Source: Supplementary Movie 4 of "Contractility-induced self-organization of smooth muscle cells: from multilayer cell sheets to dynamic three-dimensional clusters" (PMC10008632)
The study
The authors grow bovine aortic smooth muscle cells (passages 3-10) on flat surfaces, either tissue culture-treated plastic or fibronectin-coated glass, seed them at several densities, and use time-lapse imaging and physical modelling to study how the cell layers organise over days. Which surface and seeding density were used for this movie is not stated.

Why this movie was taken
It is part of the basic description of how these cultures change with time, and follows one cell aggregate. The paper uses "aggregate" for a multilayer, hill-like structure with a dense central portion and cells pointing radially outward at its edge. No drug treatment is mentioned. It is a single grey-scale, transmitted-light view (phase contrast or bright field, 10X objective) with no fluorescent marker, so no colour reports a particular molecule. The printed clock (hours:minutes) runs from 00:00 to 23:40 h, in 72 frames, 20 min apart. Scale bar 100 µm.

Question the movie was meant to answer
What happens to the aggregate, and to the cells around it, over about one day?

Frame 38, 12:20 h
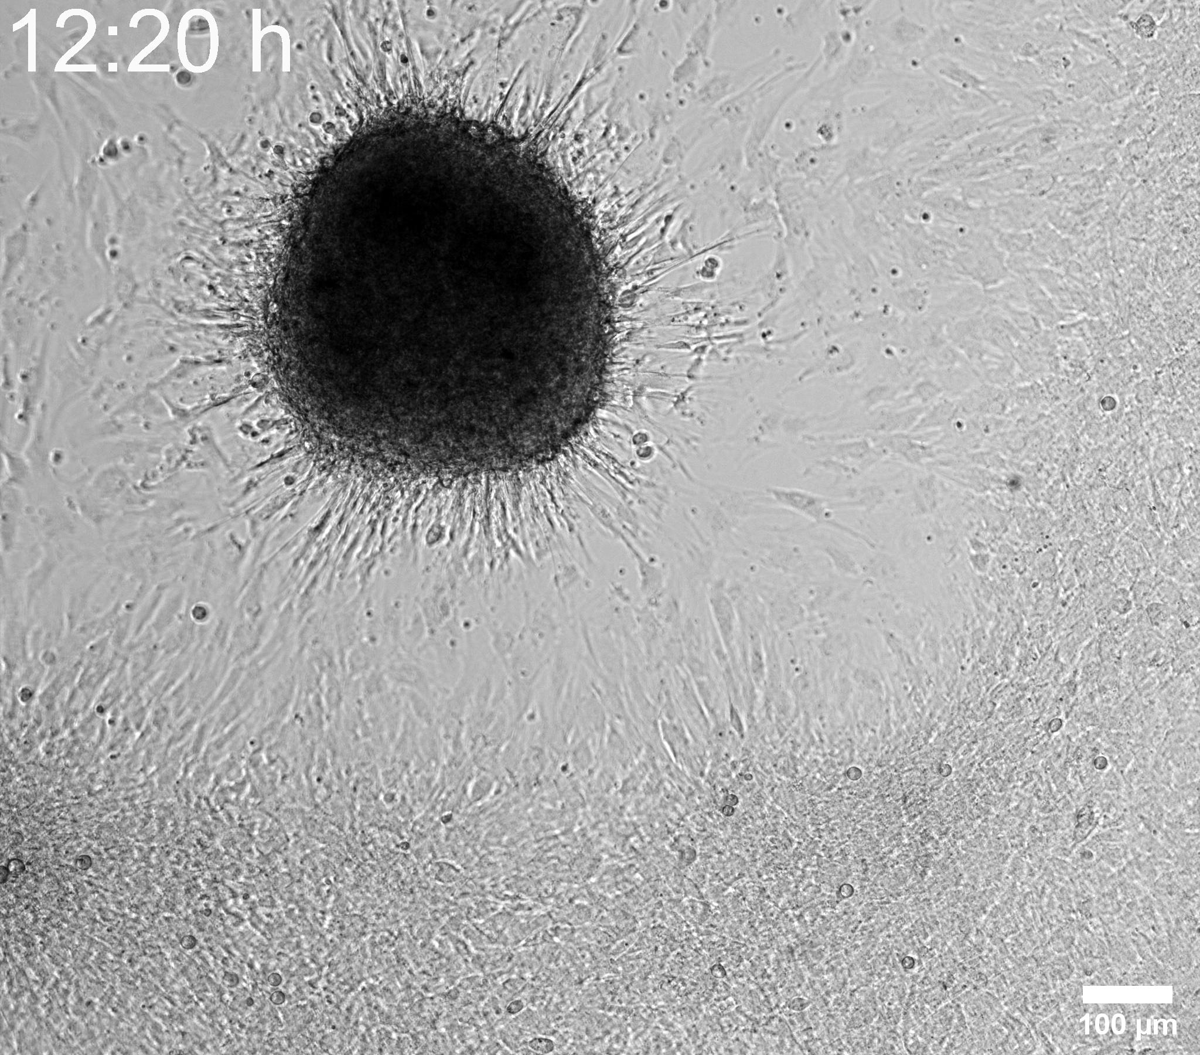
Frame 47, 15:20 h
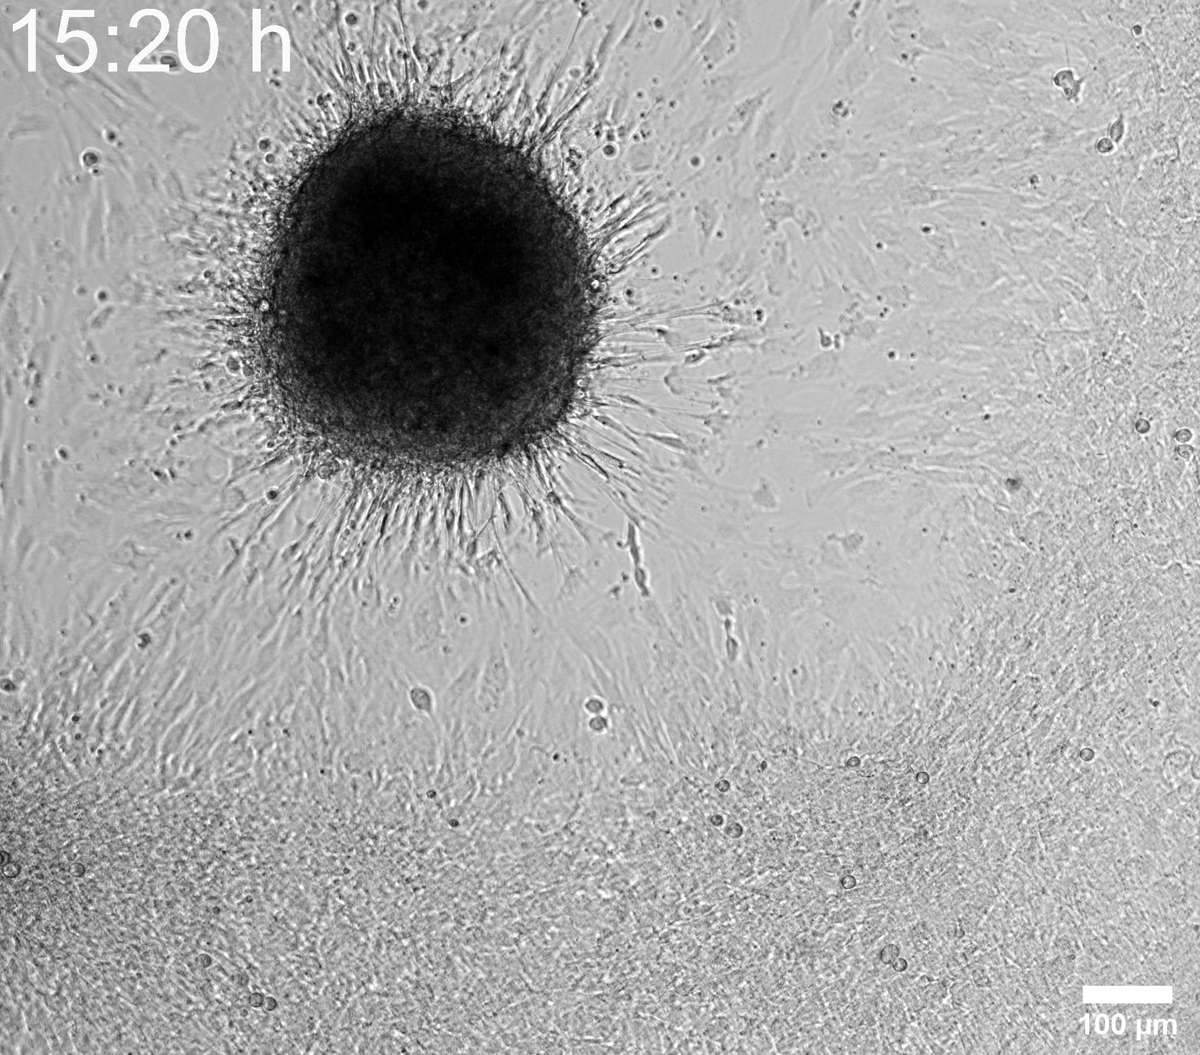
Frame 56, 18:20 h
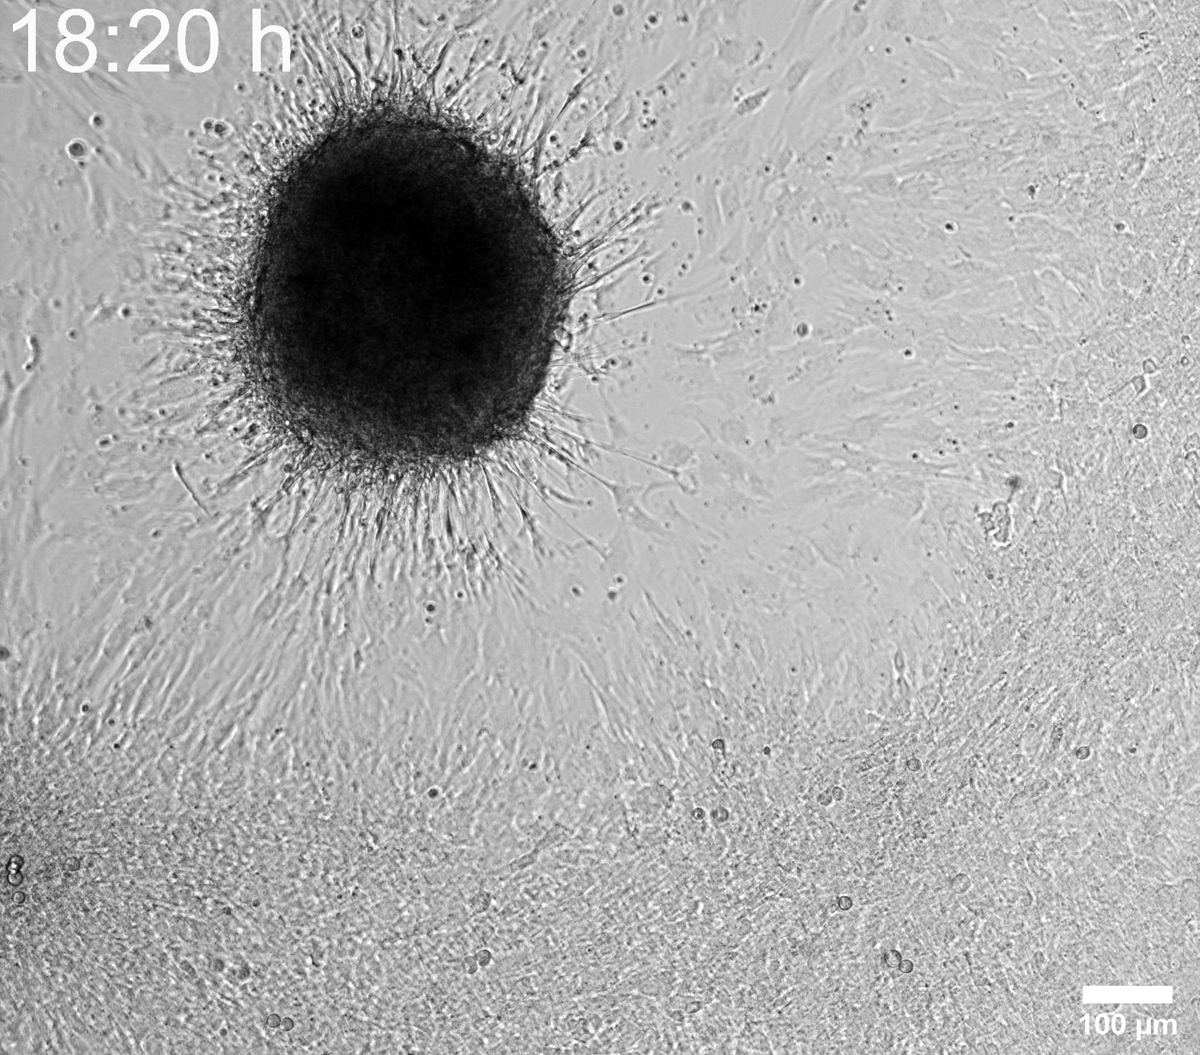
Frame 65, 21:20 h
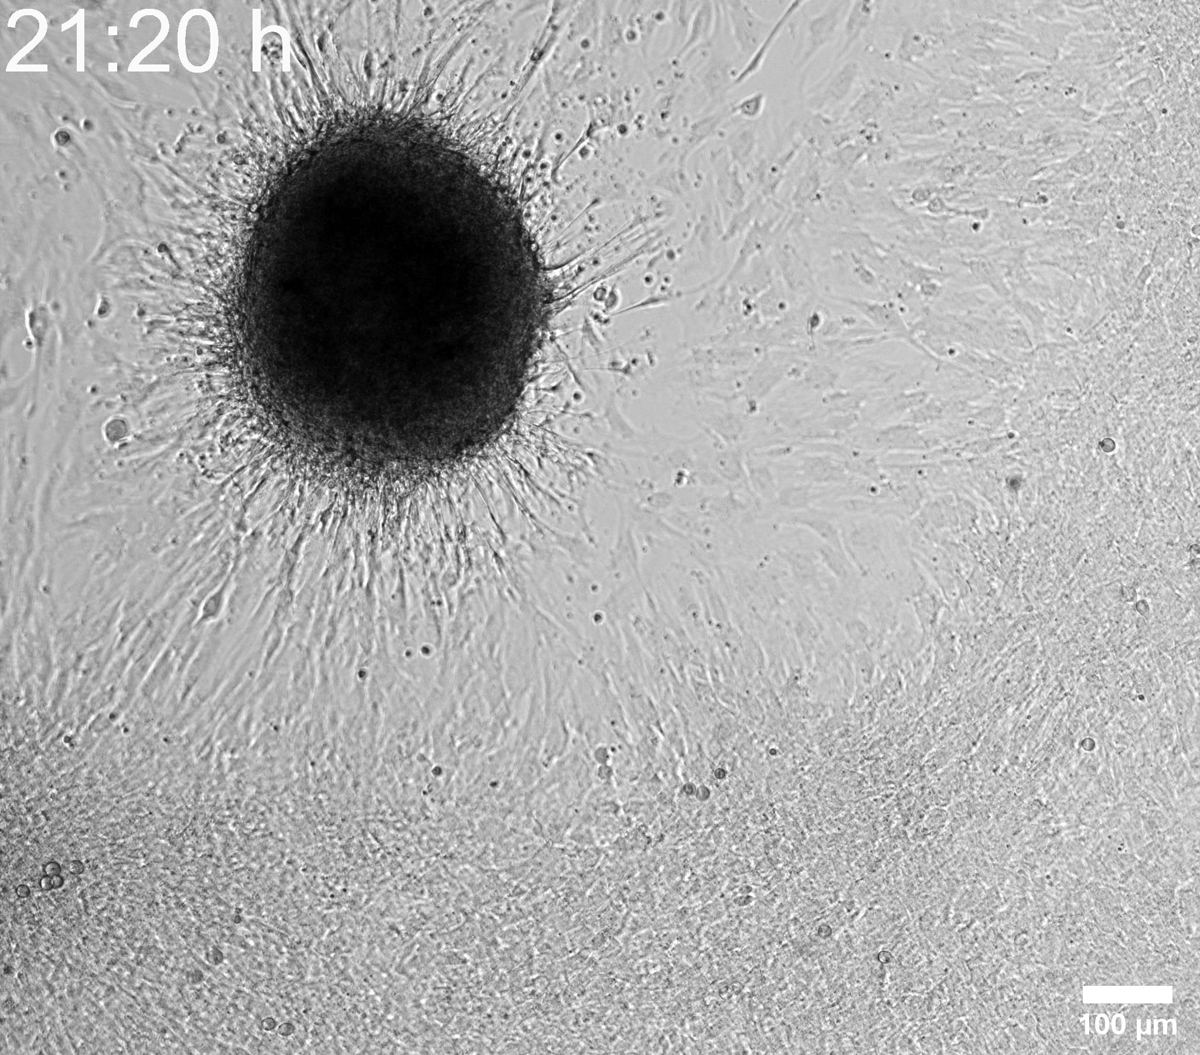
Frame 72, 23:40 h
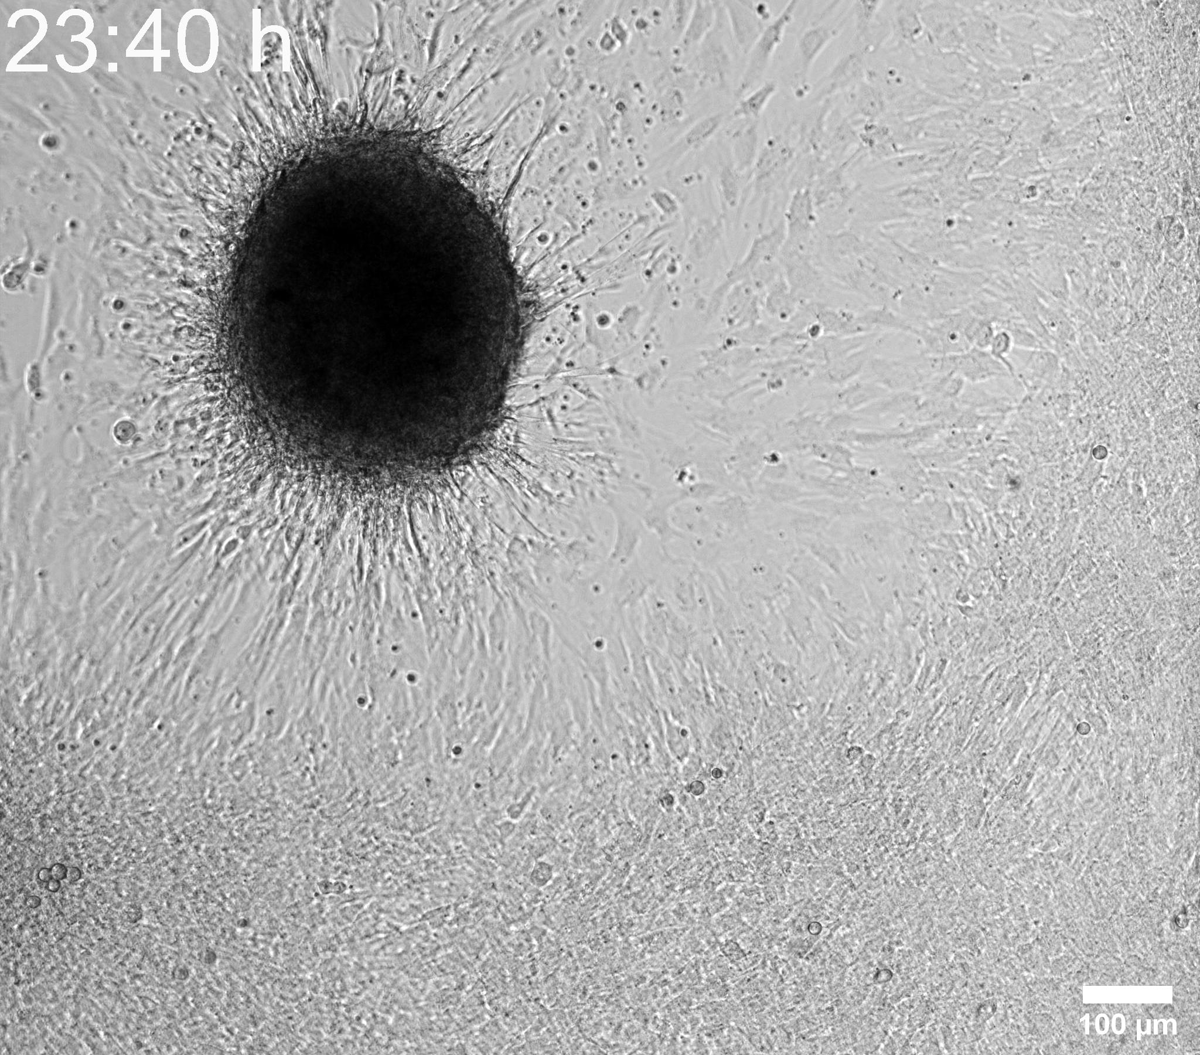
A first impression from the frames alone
The detached mound moves as a body, beginning about 8 h after the tear. Seen: the torn side retreats while the opposite flank advances and the core's texture moves the same way; the sheet shows no matching shift. Inference: uneven anchorage by the radial fringe lets one side win a tug-of-war, turning symmetric compaction into net motion. The delay suggests that a slow change in anchorage, and not the recoil itself, starts the motion. Collective motion of a whole smooth muscle aggregate is not explained by the background.

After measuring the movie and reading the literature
Torn-off muscle cell mound slides as a unit
In the one filmed case (1 of 1), a mound of smooth muscle cells that had torn free from its sheet crept sideways and then, about nine to ten hours after the tear, slid as a whole roughly two and a half times faster, which is an instance of the cluster movement the authors already describe, with its cause untested.

What cannot be tested comes first. The movie holds one mound and one tear, no force measurement and no perturbation, so neither the cause nor the delay can be generalised. The one check of cause that I could make, fringe asymmetry against velocity, failed in x (r=0.07) and was weak in y (r=0.44).

The movement itself is real. Over frames 35-72 the outline centroid goes about 80 µm left. Inside the core 36 of 36 texture tracers go left, by a median of 63 µm, and 33 of 36 also drift down. The left flank advances while the right retreats. Stage drift is excluded: the sheet moves a median of 2 µm left below and 12 µm at the right, and 44 of 46 tiles do not share the mound's shift.

The timing needs correcting. Movement does not begin about 8 h after the tear. From frame 12 to 24, 34 of 36 tracers already went left and 24 of 36 up, away from the torn corner. The core then crept at about 2 µm/h while the left edge was almost fixed. At 12.3-13.0 h, 9-10 h after the tear, the core sped up to 5.8 µm/h and the left edge from 0.5 to 5.0 µm/h. All 36 tracers are faster afterwards, and the break hardly moves when early or late frames are dropped. It is an acceleration, not a start.

Unequal anchorage remains the most likely cause. Right-hand fringe cover falls around the change in 9 of 9 settings, more than the left in 8 of 9, but the falls are small near the rim. Loss of right-hand anchors and stronger pull from the left cannot be told apart.

Movement is ordinary in these cultures: 5 of 5 other movies opened show it, although in Movie 6 it is small and partly confounded by background shift. The paper says clusters are mobile, plots one path and its speed, gives about 26 µm/h, and names contractile imbalance as the cause. Fig. S4 shows this same mound, tearing only. Fig. S6 reports minimal movement after stabilisation. A theory of cohesive monolayers likewise gives no net displacement on a uniform substrate.

What is left is narrow: the pinned interval, and a leftward course although the visible dense sheet lies below and right. That sits uneasily with the authors' rule that clusters go to the cell-rich side, but the area left of the frame is unseen.

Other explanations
1) Stage drift: below 2%. 44 of 46 sheet tiles did not share the shift while 36 of 36 core tracers moved left. 2) Only an outline change through lopsided compaction: fits before about 12 h (left edge still, right retreating); afterwards against it are 36 of 36 tracers and both flanks. About 5% for the late phase. 3) Slow recoil from the tear: motion speeds up instead of decaying, and early motion is up-left (24 of 36 up) but late motion is down-left (33 of 36 down). About 5%. 4) Pull toward the cell-rich side (the authors' rule): against it, the visible dense sheet lies below and right while the main motion is left; for it, the late downward turn is toward the sheet, and outer texture is a little higher left (12-15) than right (9-13); the field beyond the left border is unseen. About 20%. 5) Stronger traction by the left fringe, without right-hand anchor loss: left fringe cover is flat or falls slightly, but cover does not measure traction, so this stays open inside the general account.

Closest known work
PMC10008632 (source paper, opened with supplements) is nearest: same cells, same whole-cluster movement, same proposed cause, shown on other clusters. Left as new: only the timing (pinned flank, then 2.5-fold acceleration 9-10 h after the tear) and the leftward course of this one mound.
PMC8786814 (passages opened): theory in which traction and contractility at the edges move a cohesive monolayer on a stiffness gradient; on a uniform substrate its net displacement is zero, so asymmetry is required. Same idea of unequal edges; differs in being a flat monolayer model without a tear, a mound or smooth muscle.
PMC11285874 (search opening only): migration and convection in spreading aggregates; not opened. 'Running spheroids' is a recalled lead that the search did not retrieve.

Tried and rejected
Static-debris tracking: most candidates were moving cells or the printed clock; the one steady spot may be on the optics. Fringe vector as a predictor of velocity: failed. A first measurement of the other movies returned nothing and was replaced. Early Movie 7 displacement spoiled by the mask changing from one cluster to two, so counted from 3.3 h. Smooth acceleration (quadratic or cubic) fits worse than two slopes, but frames are autocorrelated, so the size of the preference is not a formal test.

